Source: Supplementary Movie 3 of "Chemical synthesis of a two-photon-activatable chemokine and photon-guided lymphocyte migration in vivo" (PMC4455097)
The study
The authors synthesise a caged form of the human chemokine CCL5 (hCCL5), designed to be inactive until light releases it, and use a focused 720-nm two-photon laser to deliver active chemokine at chosen spots near mouse T cells.

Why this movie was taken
It tests the light-delivered chemokine on a T cell in contact with another cell. Activated mouse CD8+ T cells were mixed with CD4+ cells pulsed with OVA 257-264 peptide, which serve as antigen-presenting targets, on an ICAM-coated dish. Single panel: grey transmitted-light-like image with red fluorescence. One cell is red, its partner is not; the paper does not state which type is red here (dsRed marks CD8+ cells in its other in vitro movies). Red cross: current laser focus; red dots: described as previous focus positions. Uncaging is continuous. Printed clock 0:00:01 to 0:06:57 (h:mm:ss), 40 frames, about 11 s apart. Scale bar 10 µm by the movie caption (the figure legend says 5 µm).

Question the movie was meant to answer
How, if at all, does a CD8+ T cell in contact with a target cell respond to active CCL5 released nearby?

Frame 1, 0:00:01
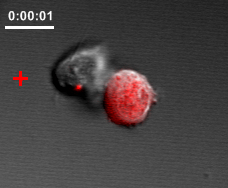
Two lymphocytes sit touching on ICAM: an activated CD8+ T cell and a CD4+ cell displaying OVA peptide on MHC class I. From other work, a CD8+ T cell whose receptor recognises that peptide stops crawling, grips the target through LFA-1 and ICAM-1, and turns its actin and secretory machinery toward the contact. CCL5 can pull the other way: through Gi-coupled receptors, chiefly CCR5 on activated CD8+ cells, it drives Rac-dependent actin growth on the side receiving most ligand. However, chemokine receptors drawn into a synapse have been reported to shift from Gi to Gq coupling, which favours adhesion over migration (PMC7848080). The experiment asks whether a local CCL5 source can redirect a T cell already engaged with a target.

At the start, the labelled cell is rounded, with only small surface projections on its far side, so it shows no clear leading edge. Its unlabelled partner is irregular and spread, with a thin, low skirt of cytoplasm reaching the labelled cell. Contact is evident, but a mature synapse cannot be inferred from shape. Which cell is CD8+ is open: dsRed marks CD8+ cells in one movie of this study, but in its companion movie of a tethered pair the unlabelled cell lies next to the focus and extends toward it. Here too the focus lies beyond the unlabelled cell, on its free side, so that cell may be the CD8+ cell under test. The bright spot on it may be an earlier focus mark or fluorescent material. One frame cannot show a response.

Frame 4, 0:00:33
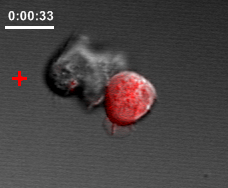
The labelled cell begins to break its rounded symmetry, pushing out thin cytoplasm while its body stays put. A broad, faintly labelled veil with a rib-like streak emerges from one flank within about 20 seconds, probably a lamellipodium driven by Arp2/3-branched actin; a pressure-driven bleb is less likely, given the rib. A fine, faintly labelled fold also appears at the neighbouring edge of the contact, reaching toward the partner, while the far side draws briefly into a blunt point and then rounds off again.

The veil opens sideways rather than squarely toward the focus, so CCL5 steering is not yet shown; receptor signalling at the contact or spontaneous ruffling could also produce it. The unlabelled cell spreads a sheet along the labelled cell, away from the source, even as its body shifts slightly toward it. Its bright spot moves with it, dims and breaks up, favouring fluorescent material on or in the cell over a focus mark.

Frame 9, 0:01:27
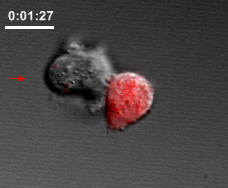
The labelled cell turns its thin veil into a short, cytoplasm-filled protrusion, then partly withdraws it without crawling. Label enters the veil from its base over about 20 to 30 seconds, so cell contents follow the membrane outward. The thin margin then retracts, leaving a tapered corner by 1:27. Actin growth probably opened the space and myosin-driven cortical tension pushed cytoplasm in; without firm adhesion to ICAM, the extension would not hold.

The side facing the partner flattens, and small labelled projections persist there, consistent with continued adhesion and probing. The faintly labelled fold widens into a flap at 0:44 to 0:55, but its label is almost gone by 1:05 and absent by 1:16, so it is withdrawn and was not a stable advance toward the source. The ruffle left in its place carries no label and therefore probably belongs to the partner.

The unlabelled cell, nearer the focus, draws in most of its outlying sheets and becomes more compact. Its source-facing edge pulls back by just under 1 µm and then returns, so it makes no net advance. Both cells are remodelling, but neither yet shows sustained CCL5-directed movement.

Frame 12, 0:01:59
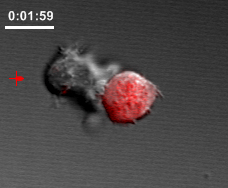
The labelled cell finishes reabsorbing its side protrusion and starts new activity at opposite ends, so it is still trying out directions rather than committing to one. By 1:48 the tapered corner has blunted, probably as cortical tension returns its cytoplasm to the body. The flat contact side then bulges slightly into the partner, with a small labelled projection there at 1:59. This could be an early turn toward the source or simply relaxation as the corner retracts. From 1:48, fine spikes and a tapering point also extend from the far side. They reach beyond the former edge, so they are more likely new protrusions than retraction fibres, and they point away from the CCL5.

The unlabelled cell narrows toward the contact and extends an arm along the labelled cell's shoulder, while its lower ruffle gives way to a faint sheet. Its source-facing edge again stays put. The pair remains attached, and strong, one-sided CCL5 polarisation is still not evident.

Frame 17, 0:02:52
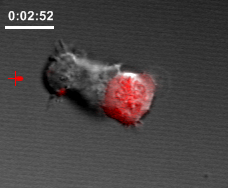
The labelled cell drops its two opposing probes and starts a broader front on the shoulder facing away from the CCL5. At 2:09 a labelled spike points into the contact, roughly toward the source, opposite another on the far side. Both are gone by 2:31, leaving the cell nearly round, so the earlier hint of a turn toward the source weakens. Their brief life suggests filopodia-like actin bundles that were not stabilised.

From 2:41 a faint veil opens at the far shoulder, and by 2:52 a labelled lobe fills in behind it while the opposite lower end tapers to a spiky tip. As before, cytoplasm probably follows actin-driven membrane outward. This resembles early front–rear polarity, but the body has not crawled.

The unlabelled cell thickens its narrow neck into a broad column against the labelled cell, and its arm ends in a small fork on that cell's shoulder. Its lower sheet disappears. Contact is therefore maintained or broadened, perhaps competing with any chemokine cue.

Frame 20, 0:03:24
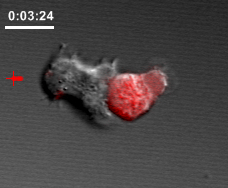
The labelled cell turns its far-shoulder lobe into a wide, cytoplasm-filled protrusion, making this its clearest polarised shape so far, but it points away from the CCL5. A ragged, faint veil leads the lobe until 3:13. By 3:24 the lobe has stopped lengthening and its edge has thickened, probably as actin ruffles fold back. The leading veil makes a passive bleb or a uropod less likely. The opposite lower end loses its spikes and draws in, consistent with rear contraction, yet the body shifts only slightly.

The unlabelled cell follows and keeps contact: its shoulder arm first reaches over the labelled cell, then lifts into upright ruffles, while a granular sheet spreads down along the contact's lower side. Its source-facing edge barely moves in this interval.

The focus has been stepping slowly away, by about 1.4 µm since the start. The labelled cell is not following it, but the unlabelled cell's near edge has crept about 2 µm the same way overall, keeping a gap of 5 to 6 µm. That could be weak attraction or ordinary spreading, since much of the creep came in the first half minute. The labelled cell may be trying to crawl off while tethered, or responding to the contact itself; the frames cannot separate these.

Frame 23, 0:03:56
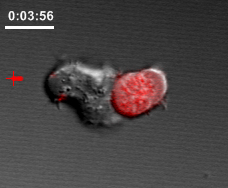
The labelled cell now moves its body into the lobe instead of pulling the lobe back, its first small net displacement, and it is directed away from the CCL5. The notch between lobe and body fills, dense label spreads forward, and the contact side and lower end draw inward while the lobe tip holds its place. Unlike the protrusion that failed at 1:27, this one probably found enough LFA-1 grip on ICAM for rear contraction to push the body forward. The leading veil is gone, leaving a thick rim, so the front has paused. From 3:45, fine spikes grow from the lower far flank; that edge is bulging outward, so they are more likely new filopodia than retraction fibres. A small labelled tuft also persists at the upper contact corner.

The unlabelled cell follows: its upright ruffles subside, its lower sheet thickens into a bulky lobe against its partner, and its source-facing edge recedes slightly. The focus stays still, so both cells drift away from it while remaining attached, giving no sign of attraction.

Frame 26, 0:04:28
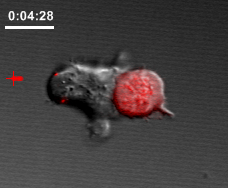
The labelled cell gives up its shoulder lobe and moves its protrusive activity to the lower far flank, so the front it had just advanced into was not stable. The lobe tip recedes and the body becomes nearly round, probably because its LFA-1 grip on ICAM was only temporary. Meanwhile one flank spike lengthens outward by about 2 µm. Its base fills with labelled cytoplasm by 4:17, and a thin, faintly labelled web opens beside it by 4:28. Growth over unoccupied surface supports an actin-driven protrusion over a retraction fibre; a developing uropod is possible, but the body is not moving toward the source as that would predict.

The unlabelled cell draws in its lower lobe but pushes out a rounded knob there, either a bleb or a lifted ruffle, and raises another ruffle at the upper contact corner by 4:28. Its source-facing edge recedes slightly again. The pair stays attached, and the labelled cell's new protrusion still points away from the CCL5.

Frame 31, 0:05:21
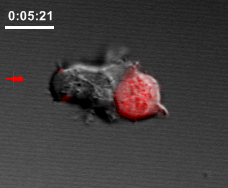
The labelled cell withdraws its far-flank protrusion and builds a new one at the upper contact corner, so its activity returns to the side touching its partner. The web beside the spike fills into a labelled cone by 5:00, then shrinks to a short, curved spike. The far edge draws in by somewhat under 1 µm while the contact face stays put, suggesting rear-like contraction rather than crawling. At the upper corner, a labelled tuft grows from 4:39 into a frilled cone, with cytoplasm again probably filling actin-driven membrane folds.

This cone points sideways along the junction, not toward the CCL5. It could be an early turn, but probing of the partner's adjoining sheet explains it equally well.

The unlabelled cell collapses its lower knob into faint remnants, while its upper ruffle rises and widens and a thin sheet spans the corner. Its source-facing edge again recedes slightly. Adhesion persists, without attraction by either cell.

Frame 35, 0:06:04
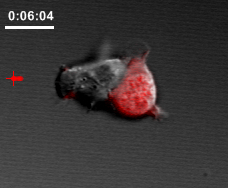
The labelled cell now shifts its body by roughly half a micrometre toward its partner, which is also toward the CCL5; unlike before, the contact side itself advances. Its far edge draws in by about 1 µm, the lower contact side gains about half that, and a small labelled point pushes into the partner by 5:53. Its main protrusion still runs sideways, though. The frilled cone at the upper corner widens, a faint veil appears beyond it at 5:53, and by 6:04 it is a broad, label-filled lobe with a spike, probably actin-led extension followed by cytoplasm.

The lower far spike lengthens until 5:43, then thickens into a short, frayed tail as the body moves away from it. That makes a uropod or an anchored rear more plausible than I allowed at 4:28.

The unlabelled cell clears its lower remnants, bulks up against the now slanted contact, and draws its source-facing edge in by about 1 µm. The two cells are therefore closing on each other, so tighter adhesion or pulling by the partner could explain the shift as well as chemokine attraction.

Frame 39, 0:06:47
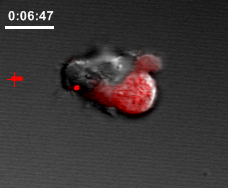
The labelled cell now makes its first large protrusion toward the CCL5, sliding along its partner's lower flank without letting go. The small point at the lower contact thickens into a lobe by 6:15, and by 6:47 it reaches about 4.5 µm beyond the 6:04 edge, roughly 6 µm per minute, a speed typical of crawling T cells. Dense label fills it almost as it grows, suggesting actin growth at the tip with cytoplasm pushed in from behind, although no leading veil is clear here and a pressure-driven bulge remains possible. Where it overlaps the partner's granular cytoplasm, it probably slips over or under that cell.

The competing fronts lose out. The tail is withdrawn by 6:25, consistent with an anchored rear letting go. The upper lobe peaks around then, and rounds into a shrinking, narrow-necked knob, probably as its actin support fails. Yet the far edge of the body hardly moves, so this is polarisation more than migration.

The unlabelled cell draws its source-facing edge back another 1 µm or so, so it is not attracted. CCL5 steering of the labelled cell is now more credible, but spreading along its partner could give the same direction, the response comes late, and it is not established that this is the CD8+ cell.

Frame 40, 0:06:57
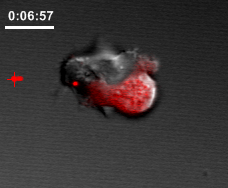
The labelled cell broadens its source-side protrusion instead of lengthening it. Its faint outermost tip gains almost no ground, but dense label advances by nearly 1 µm behind it, the lobe widens by about 1 µm along its length and 2 µm near the tip, and a ragged, faintly labelled fringe appears at its lower front, beyond the partner's edge. This is probably actin ruffling over open ICAM as cytoplasm fills the lobe behind. The upper knob shrinks and crumples, so the competing front continues to fail, while the rear edge of the body still holds its place.

The unlabelled cell raises a ruffle on its upper side and branched projections at the contact corner. Its source-facing edge pauses, and the pair remains attached.

The movie therefore ends with the labelled cell polarised toward the CCL5 without leaving its partner. If it is the CD8+ cell, this fits chemokine signalling redirecting an engaged T cell. If the unlabelled cell, which stands nearer the focus, is the CD8+ cell instead, the engaged T cell has ended farther from the source than it began and the late lobe is its target's. The earlier fronts pointed elsewhere, the response was late, and spreading along the partner remains possible; one pair without a control cannot establish CCL5 as the cause.

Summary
An engaged CD8+ T cell balances two signals: receptor and LFA-1 adhesion to its target, and CCL5 acting through Gi-coupled receptors to bias actin growth. Here the pair stays attached throughout, and which cell is CD8+ is not settled. The labelled cell begins rounded (0:01) and tries successive fronts. A flank veil fills with cytoplasm and is withdrawn by about 1:59. A larger lobe forms on the far shoulder (2:52–3:24); the body moves into it, away from the CCL5, by 3:56, then abandons it by 4:28. Activity shifts to the upper contact corner by 5:21, and the body moves about 0.5 µm toward its partner by 6:04. A lobe then grows along the partner's lower flank toward the source, reaching about 4.5 µm by 6:47 and broadening by 6:57 as the upper knob shrinks. The unlabelled cell remodels continually; its source-facing edge creeps about 2 µm toward the focus by 3:13–3:24, then recedes about 4 µm by 6:47. Neither cell reaches the focus.

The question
The movie answers this partly. A labelled cell in contact with its partner can repolarise and send a large protrusion toward the CCL5 source without detaching, shown from 6:15 to 6:57 and clearest against the rounded cell at 0:01. However, its rear edge hardly moves late on, and the label's centre shifts about 1.7 µm toward the source after 6:04, which only offsets its earlier drift away; this is polarisation more than migration. Its earlier main fronts point away (3:24–3:56) or sideways (5:21). Free CD8+ cells in two other movies of the study turn toward a focus within about one to three minutes, so six minutes is slow. Gradual CCL5 build-up might explain the delay, but spontaneous front switching or spreading along the partner could too. Identity matters most. In the companion movie of a tethered pair, the unlabelled cell lies next to the focus and extends several micrometres toward it from about 2:30, while the labelled cell stays distant. If the unlabelled cell is CD8+ here as well, the engaged T cell fails to advance and finally retreats. That would fit a synapse that holds it or dulls its Gi signalling, since receptors drawn into a synapse have been reported to shift to Gq coupling (PMC7848080). Synapse function is not shown, and one pair without a control cannot establish cause.

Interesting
1. The labelled cell's upper protrusion collapses as its source-side lobe grows (6:25–6:57). The fronts may compete for Rac, actin or membrane tension. The timing is clear, the mechanism is a guess. A Rac or actin reporter, with uncaging switched between sides, would test it.

2. The unlabelled cell, nearer the source, withdraws its source-facing edge after 3:24, ending about 4 µm back from its closest position. It may be a T cell held by its target, a target lacking CCL5 responsiveness, pulled by its partner, or reacting to light. The retraction is clear, the cause uncertain. CD8 and CCR5 staining, solitary cells and laser without caged CCL5 would separate these.

3. Fluorescent spots on the unlabelled cell largely travel with it, and one is bright at 0:01 and 6:57. They could be material taken from the labelled cell, perhaps by trogocytosis, or debris or autofluorescence. Confidence in transfer is low, since no transfer is seen. Z-stacks, a separate membrane dye on each cell and unlabelled-partner controls would test it.

